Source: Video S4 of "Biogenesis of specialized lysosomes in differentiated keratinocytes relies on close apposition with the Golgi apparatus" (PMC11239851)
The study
The authors culture human neonatal primary keratinocytes, either kept proliferating or made to differentiate by adding 2 mM calcium for 48–60 h, and use light and electron microscopy to study their lysosomes and Golgi apparatus and whether the two organelles are linked.

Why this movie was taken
It is live imaging of a differentiated keratinocyte expressing two fluorescent fusion proteins from transfected plasmids, with no drug treatment mentioned. ARF1-GFP (green) is the normal form of ARF1, a small GTPase that acts in membrane transport at the Golgi; it is used to follow the Golgi and its transport intermediates. LAMP1-RFP (red) marks late endosomes and lysosomes. There is a single panel with both colours merged. The printed clock runs from 0 to 458 s over 20 frames, about 24 s apart if evenly spaced. Scale bar 10 µm. A companion movie shows a proliferative keratinocyte with the same markers.

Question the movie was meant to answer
Where are the ARF1 and LAMP1 signals in a living differentiated keratinocyte, what do they look like, and how, if at all, do they move relative to each other over time?

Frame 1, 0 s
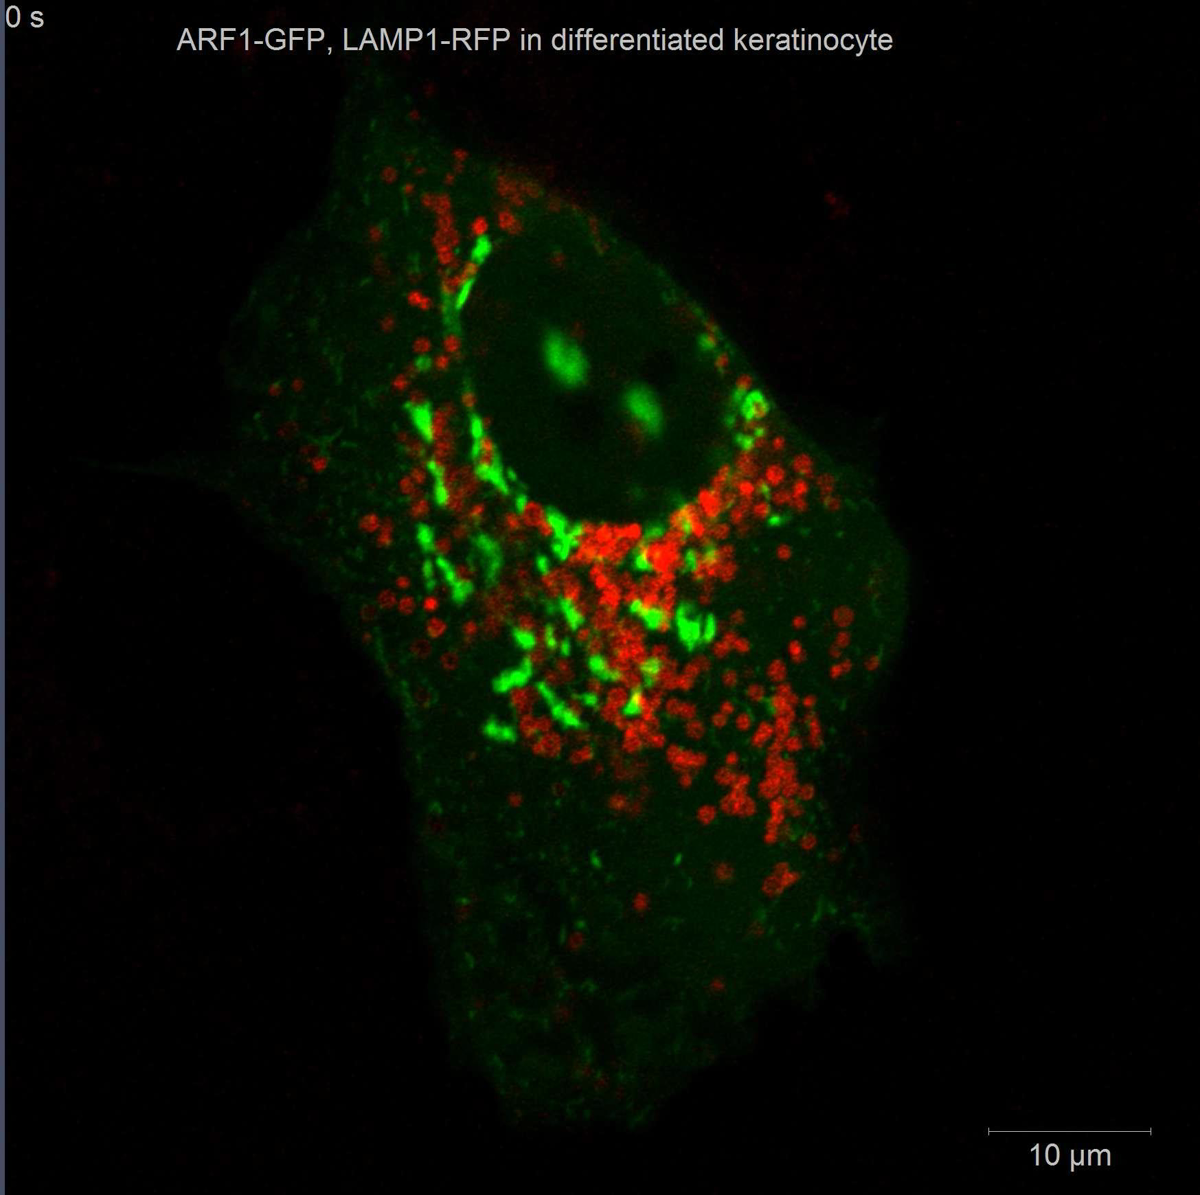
This keratinocyte is on the path toward the skin barrier, and the question is how its secretory and degradative organelles share space. ARF1 cycles between a cytosolic GDP-bound form and a GTP-bound form on membranes, where it is known to recruit coats such as COPI and AP-1. ARF1-GFP therefore reports Golgi membranes and their carriers, above a diffuse soluble pool. LAMP1-RFP sits in the limiting membrane of late endosomes and lysosomes, which receive newly made hydrolases and membrane proteins from the trans-Golgi.

At the start, the Golgi is not one compact ribbon. ARF1 marks many separate short elements, roughly 1–3 µm long, along the nuclear envelope and through the cytoplasm on one side of the nucleus, as expected from earlier work in which calcium-differentiated keratinocytes dispersed both Golgi and lysosomes (PMC6425001). Lysosomes are abundant and crowd the same region; many show a LAMP1 rim around a dimmer lumen, about 1 µm across. The two organelles interleave but mostly exclude each other: LAMP1 covers less of the ARF1-bright area than it would if the elements were shifted at random by a micron or two. Overlap is limited to a few places, and beside the nucleus ARF1 curls around a LAMP1 body. At this resolution, that could be contact, shared membrane or mere stacking in depth. Fine ARF1 specks in the periphery are probably carriers or endosomes.

Two ARF1 patches about 2–3 µm long lie within the nuclear outline, one with LAMP1 signal beside it. They are probably Golgi membrane in a nuclear groove or lying above or below the nucleus; two separate round spots that lack ARF1 look more like the nucleoli. Movement over time will test whether neighbours are actually attached.

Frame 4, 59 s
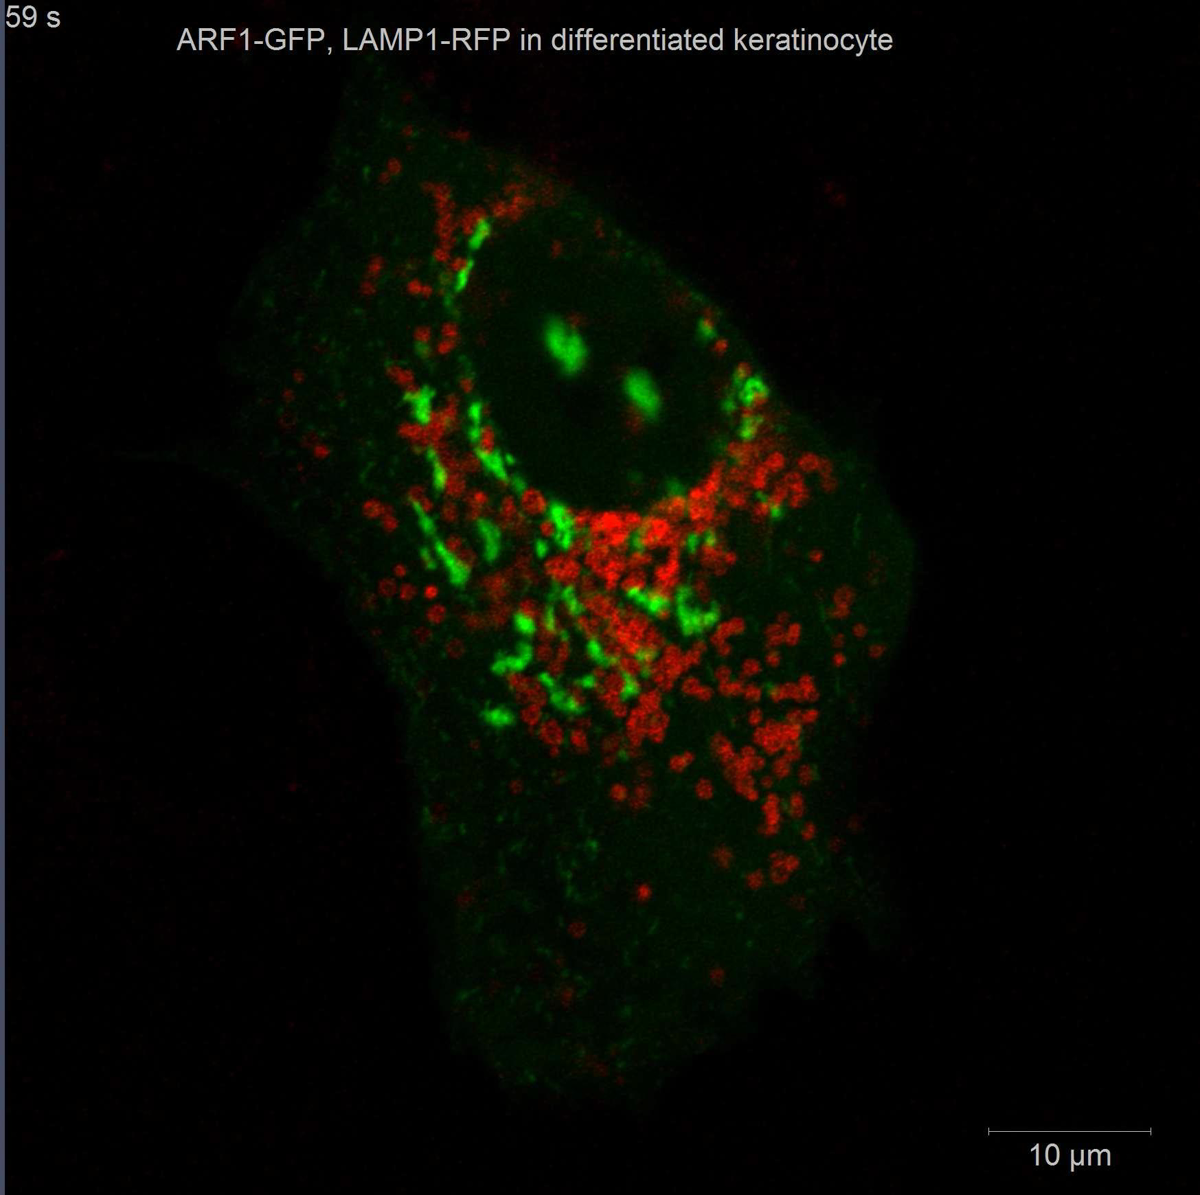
Over this first minute the two organelles behave differently: the Golgi elements hold their places while the lysosomes shuffle around them. Most ARF1 elements can be recognised throughout, apart from a slight drift shared by the whole cell, so these stacks are probably held by matrix and cytoskeleton. They still remodel. Left of the nucleus, separate ARF1 pieces come to look like one longer strand, either by joining or by shifting into focus.

LAMP1 bodies away from the nucleus regroup by a micron or more, and a column of them spreads into rows and clumps. This suggests intermittent motor-driven transport, though the sampling is too sparse to follow most individuals. The packed juxtanuclear lysosomes rearrange less obviously.

Proximity is thus mixed. One LAMP1 body stays nestled against the perinuclear ARF1 strand in every frame, consistent with tethering or simple confinement. Elsewhere, early overlap at the lower edge of the Golgi region fades, so it was probably a passing encounter or stacking in depth.

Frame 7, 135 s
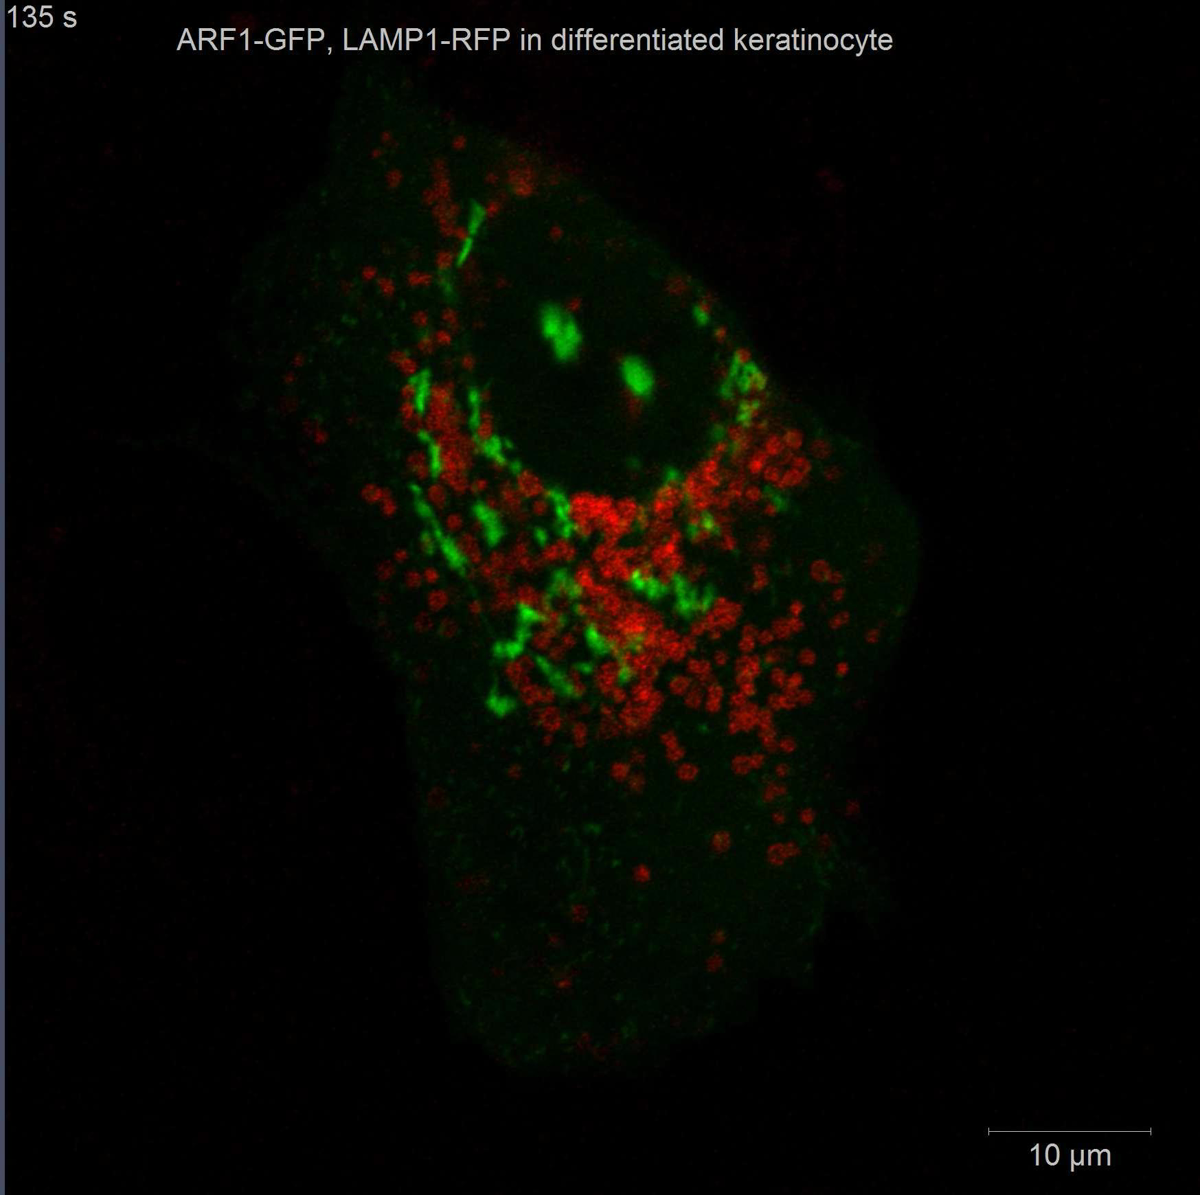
The Golgi elements keep their arrangement while lysosomes continue to redistribute around them, which strengthens the picture of a dispersed but anchored Golgi. The long ARF1 strand left of the nucleus persists, and by 135 s a fine ARF1 thread runs from its lower end toward the next elements, with another rising from the lowest one. These are probably membrane tubules linking or leaving stacks, though they could have come into focus.

The outlying LAMP1 clump loosens into smaller groups and single rings, mostly by 108 s, and on balance it moves inward. The outlying LAMP1 signal lies on average about 1.5 µm closer to the nuclear centre at 135 s than at 59 s, although neighbouring bodies still shuffle in different directions. This fits back-and-forth microtubule transport with a bias toward the cell centre, probably dynein-driven. Other lysosomes fill the corridor between two ARF1 strands beside the nucleus, yet the strands stay in place.

The LAMP1 body beside the perinuclear strand is still there after more than two minutes, favouring a lasting association, although confinement remains possible. On the nucleus's opposite flank, ARF1 and LAMP1 also repeatedly overlap within a ring-like Golgi element. Neither case shows membrane fusion or cargo transfer.

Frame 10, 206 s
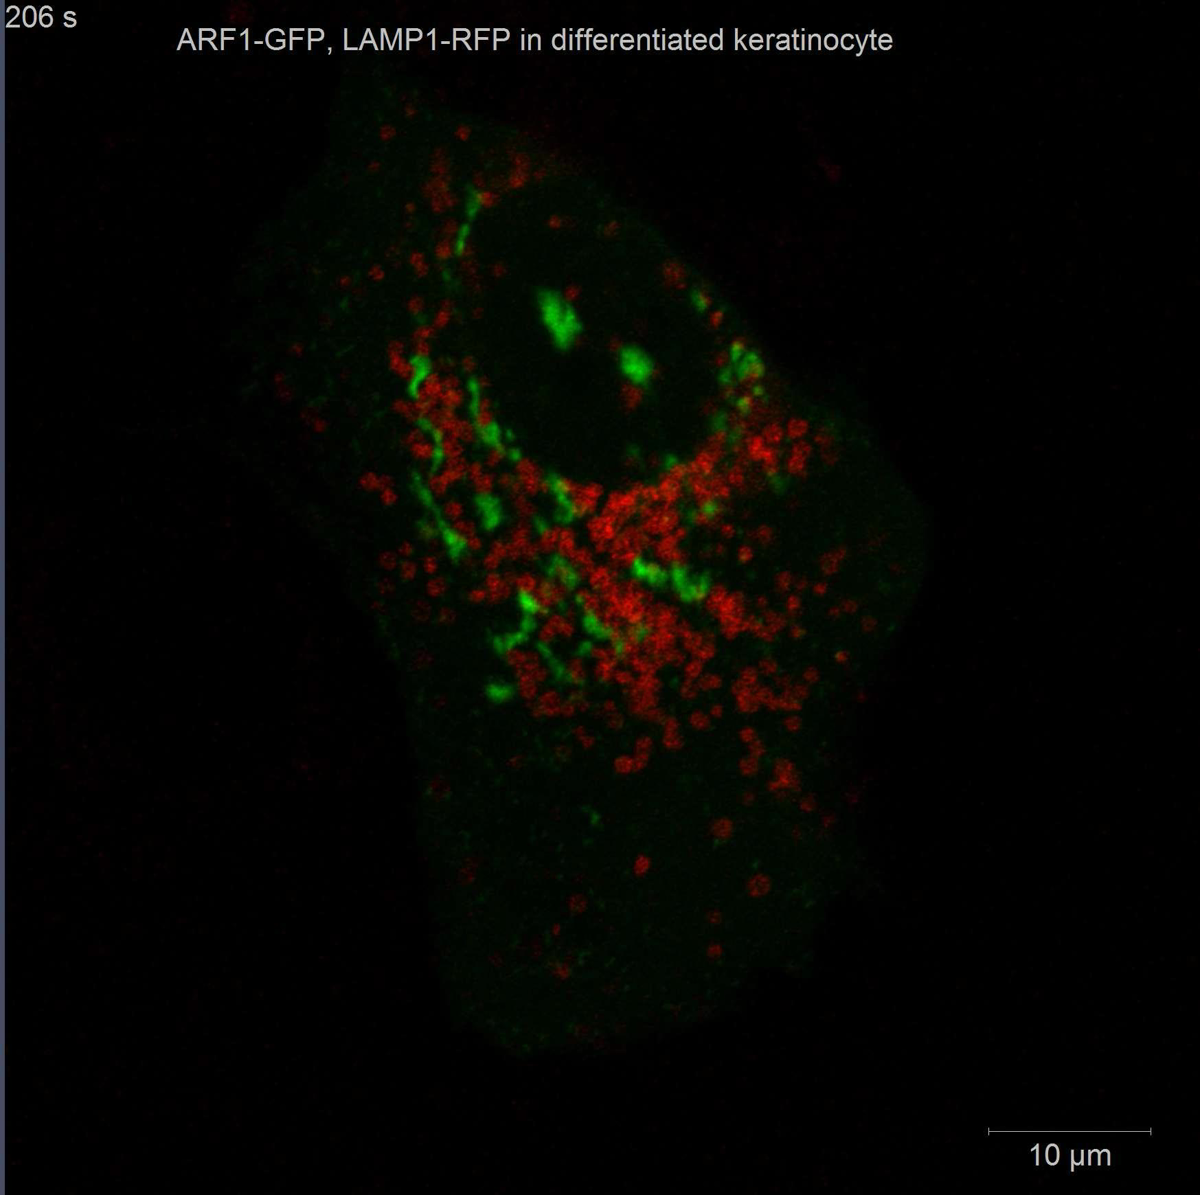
The Golgi keeps its dispersed layout for another 70 s, but the juxtanuclear lysosomes now rearrange clearly. The dense LAMP1 cluster against the lower nuclear envelope is still compact at 159 s, thins by 181 s and has opened by 206 s into separable rings with a gap at the envelope. Crowded lysosomes are therefore not locked in place; motor-driven movement probably loosens them, although some may have left the focal plane.

Beside the nucleus, part of an ARF1 strand overlaps LAMP1 at 159 and 181 s, then reappears at 206 s as a thin, curved strand with lysosomes alongside. That looks like a passing contact or stacking in depth, with no sign of lasting merger. The overlap in the ring-like Golgi element on the opposite flank persists, so associations differ in duration.

The fine ARF1 thread rising from the lowest element is visible at 159 s but no longer evident by 181 s, consistent with a short-lived tubule retracting or detaching, or with loss of focus.

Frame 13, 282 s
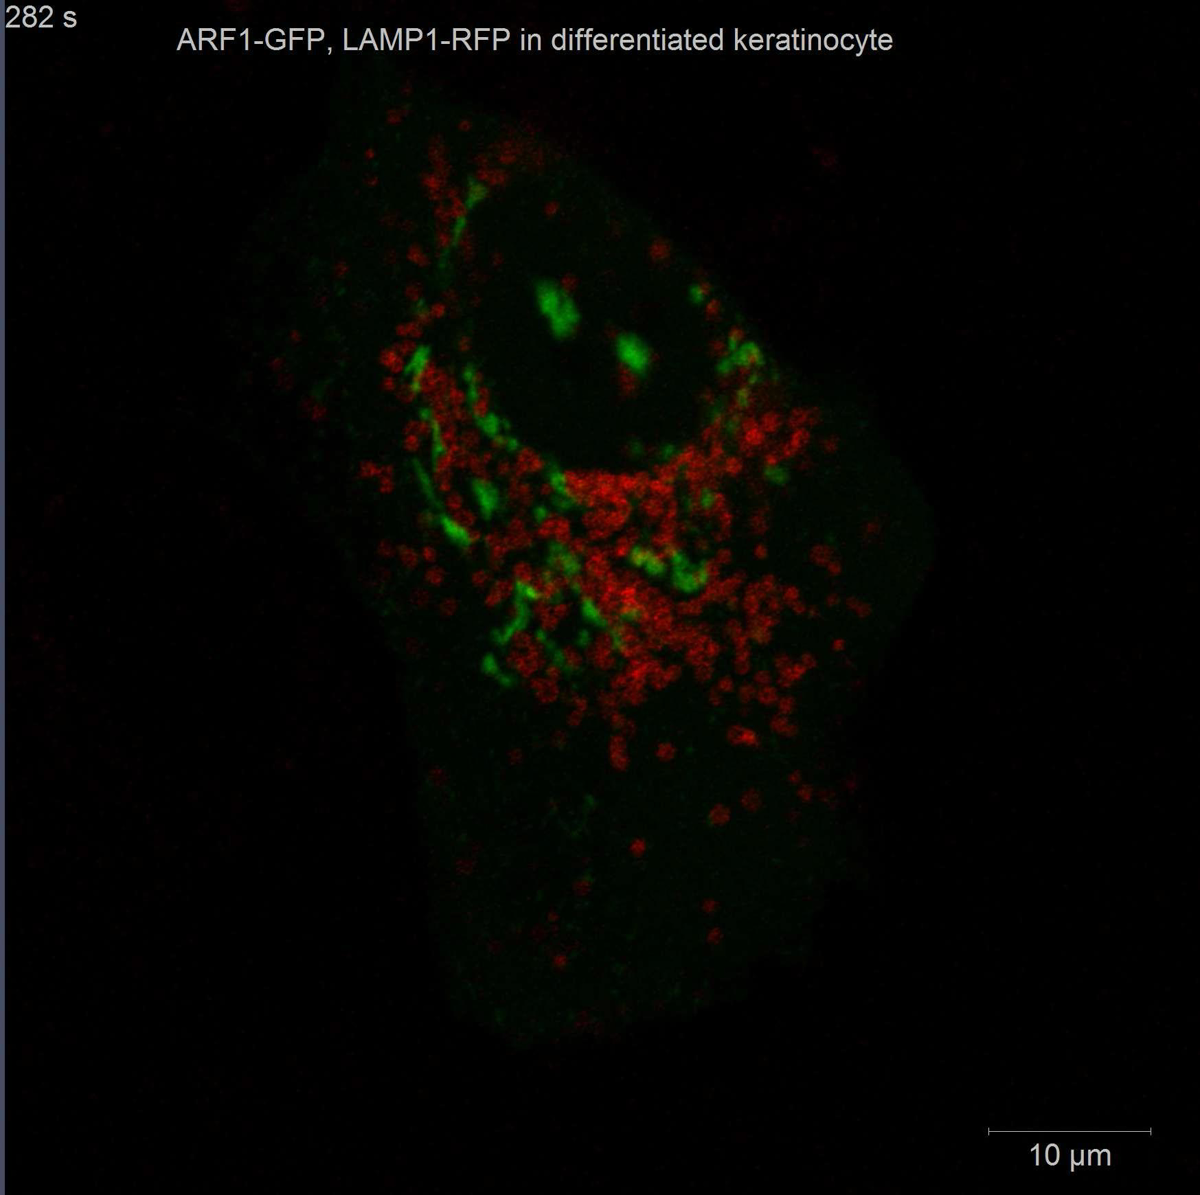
The lysosomes repack beside the nucleus while the Golgi elements flex and pivot without leaving their stations. LAMP1 bodies refill most of the gap at the lower nuclear envelope, forming a flat-topped band along it by 255 s that is still there at 282 s, so the earlier opening was reversible. This fits dynein-driven return or simple jostling in a crowd. The outlying lysosomes regroup from a clump into chains and a column, then loosen again. Yet several solitary lysosomes in the far cytoplasm barely move beyond the cell's shared drift, so mobility varies among them.

The central ARF1 element, already forked earlier, takes on a hook shape by 234 s, and the lowest element swings from lying flat to tilted. These stacks are probably anchored but flexible, though focus shifts could alter their outline. By 282 s LAMP1 again overlaps the end of the central pair nearest the nucleus, as it did in the first seconds and around 108 s and 159 s, so lysosomes visit this site repeatedly. Overlap in the ring-like element on the opposite flank continues. Neither overlap distinguishes membrane contact from stacking in depth.

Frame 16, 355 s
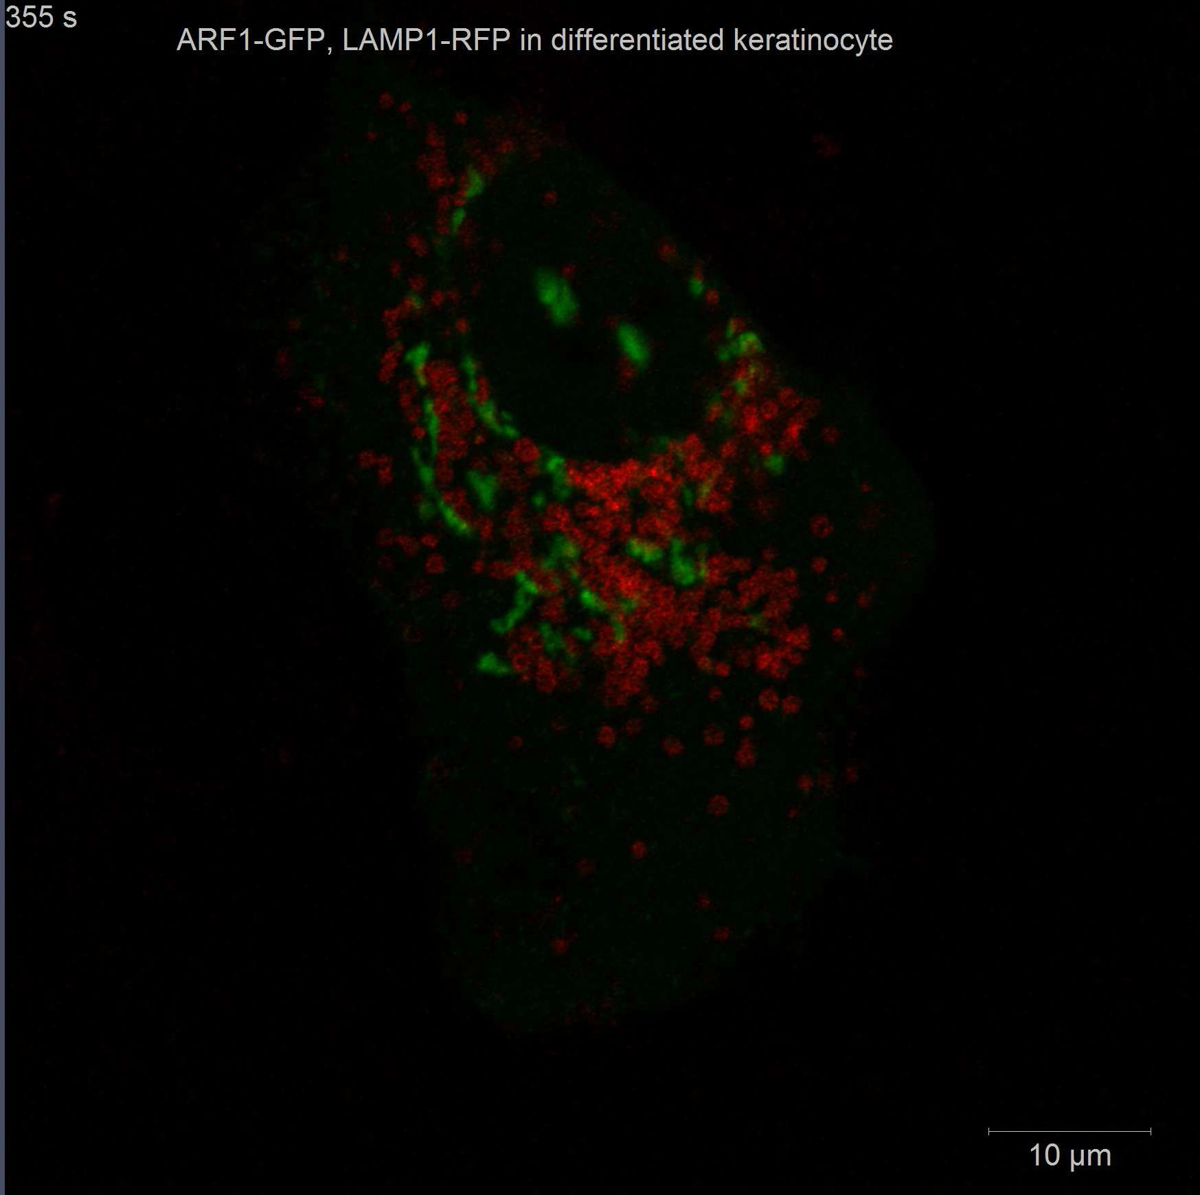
Lysosomes now gather more than they scatter, while the Golgi elements stay at their stations. The outlying LAMP1 bodies form clusters and a trailing column by 305 s. Many then lie closer to the main mass by 355 s, leaving a few single rings behind. Their average distance from the nucleus changes little in this interval, but it is about 2.5 µm shorter than at 59 s, so the regrouping adds to a slow net inward shift. That probably reflects dynein-biased transport superimposed on back-and-forth motion. The LAMP1 band along the lower nuclear envelope persists, so the repacking there has lasted.

Left of the nucleus, LAMP1 briefly overlaps the ARF1 strand again at 305 s. By 355 s the ARF1 pieces align into a nearly continuous strand beside a packed lysosome column, by linking or shifting in focus. The lowest element lies flat again, supporting flexible anchoring.

LAMP1 overlap at the central element's end dips at 305 s but returns at 331 and 355 s, so lysosomes keep revisiting this site or crowding over it. The ring-like element's overlap continues, as does one along a thin ARF1 tail entering the lysosome mass. These could be lasting contacts, but crowding alone could keep them together.

